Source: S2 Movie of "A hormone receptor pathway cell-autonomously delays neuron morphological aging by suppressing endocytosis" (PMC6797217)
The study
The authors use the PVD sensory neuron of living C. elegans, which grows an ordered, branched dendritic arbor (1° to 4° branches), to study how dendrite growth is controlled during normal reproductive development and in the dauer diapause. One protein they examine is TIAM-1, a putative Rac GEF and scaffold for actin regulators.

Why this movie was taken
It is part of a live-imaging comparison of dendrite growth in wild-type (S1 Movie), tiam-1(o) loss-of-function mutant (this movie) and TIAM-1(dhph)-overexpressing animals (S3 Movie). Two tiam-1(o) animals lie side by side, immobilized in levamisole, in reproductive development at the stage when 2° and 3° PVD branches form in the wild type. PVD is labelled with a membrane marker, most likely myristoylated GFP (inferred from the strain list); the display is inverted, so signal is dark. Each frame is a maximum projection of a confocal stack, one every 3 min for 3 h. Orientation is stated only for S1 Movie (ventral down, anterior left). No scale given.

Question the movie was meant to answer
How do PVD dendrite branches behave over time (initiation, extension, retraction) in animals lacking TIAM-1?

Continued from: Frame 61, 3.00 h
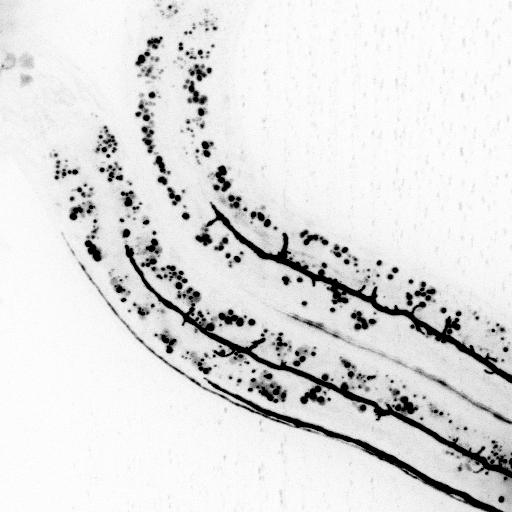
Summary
PVD builds its arbor by pushing out protrusions, guided in earlier work by DMA-1 responding to epidermal cues, and keeping those that succeed. Here, without TIAM-1, both neurons already have a strong 1° dendrite but few side branches at 0.00 h. Many new protrusions appear and shrink within minutes. The neighbour's broad-based branch extends and turns lengthwise by 0.30 h, then loses the turn by about 0.60 h while its stem survives to 3.00 h. The other neuron keeps a short lengthwise hook, with a changing tip. From 1.15 h the quieter neighbour becomes active. One process lasts about 20 min before shrinking, and a crowded row of spikes forms by 2.45 h. A few new side processes do last: one on the other neuron arises at 1.50–1.55 h, forks and survives to 3.00 h as a short tuft, and the neighbour's upright spike stands from 2.20 h to the end. Meanwhile both 1° dendrites lengthen at their ends. At 3.00 h neither cell has an ordered set of 2° and 3° branches. Actin assembly independent of TIAM-1 probably drives the exploration, while TIAM-1 helps turn it into sustained growth.

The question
Without TIAM-1, PVD branches still initiate, extend, turn and split, but most gains are withdrawn or stay short. Many protrusions shrink within 3–20 min; the neighbour's upright spike lasts about 48 min and the forked process almost 1.5 h, both still present at the end and neither growing into a long branch. The lost turn (0.30–0.60 h), the brief long process (1.40–1.85 h) and the clustered spikes (2.25–2.85 h) show this best. One branch near the edge of the field holds a lengthwise turn from 2.65 h to 3.00 h, so turning is not abolished. In the companion wild-type movie, branches also explore, but new ones become long: one that appears around 1.2 h reaches outward, forks at its far end by about 1.5 h and is still there at 3.0 h, and many branches span much of the distance toward the body edges by then. Other work likewise finds both branch addition and retraction in wild-type L3 animals (PMC13246438). The movie answers clearly that initiation and short extension do not require TIAM-1. It answers only partly how TIAM-1 changes rates: two mutant animals and one wild type, possibly not at exactly the same stage, and gut granules that hide some tips prevent firm rates.

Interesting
1. Both 1° dendrites lengthen at their ends. The stretch beyond the outermost older side branch grows by about 45% in the neighbour, mostly by 2.00 h, and by more than 80% in the other neuron, about half of its starting length being added by 1.00 h, while the spacing between two older branches on that neuron does not increase. Tip growth may need TIAM-1 less than side branching does, although other tiam-1 null mutants do end up with shorter 1° dendrites (PMC9612824). Confidence is fairly high that the ends advance, and low on what TIAM-1 contributes; tracking 1° growth in staged wild types would test it.

2. Protrusions recur at old sites and cluster on one stretch (2.25–2.85 h). Lasting patches of receptor or actin nucleator could explain this; in other work, local dendritic swellings formed with the WAVE complex precede new PVD branches (PMC8290545). Confidence is moderate; imaging tagged DMA-1, HPO-30 or WAVE together with an actin reporter would test it.

3. Gut granules look larger and darker by 1.00 h. The wild-type movie shows the same change, so it is probably not an effect of losing TIAM-1. It could reflect immobilisation or light stress, which might also alter dendrite activity in both. Confidence is low on the cause, as focus or display scaling may contribute; varying light dose and anaesthetic would test it.

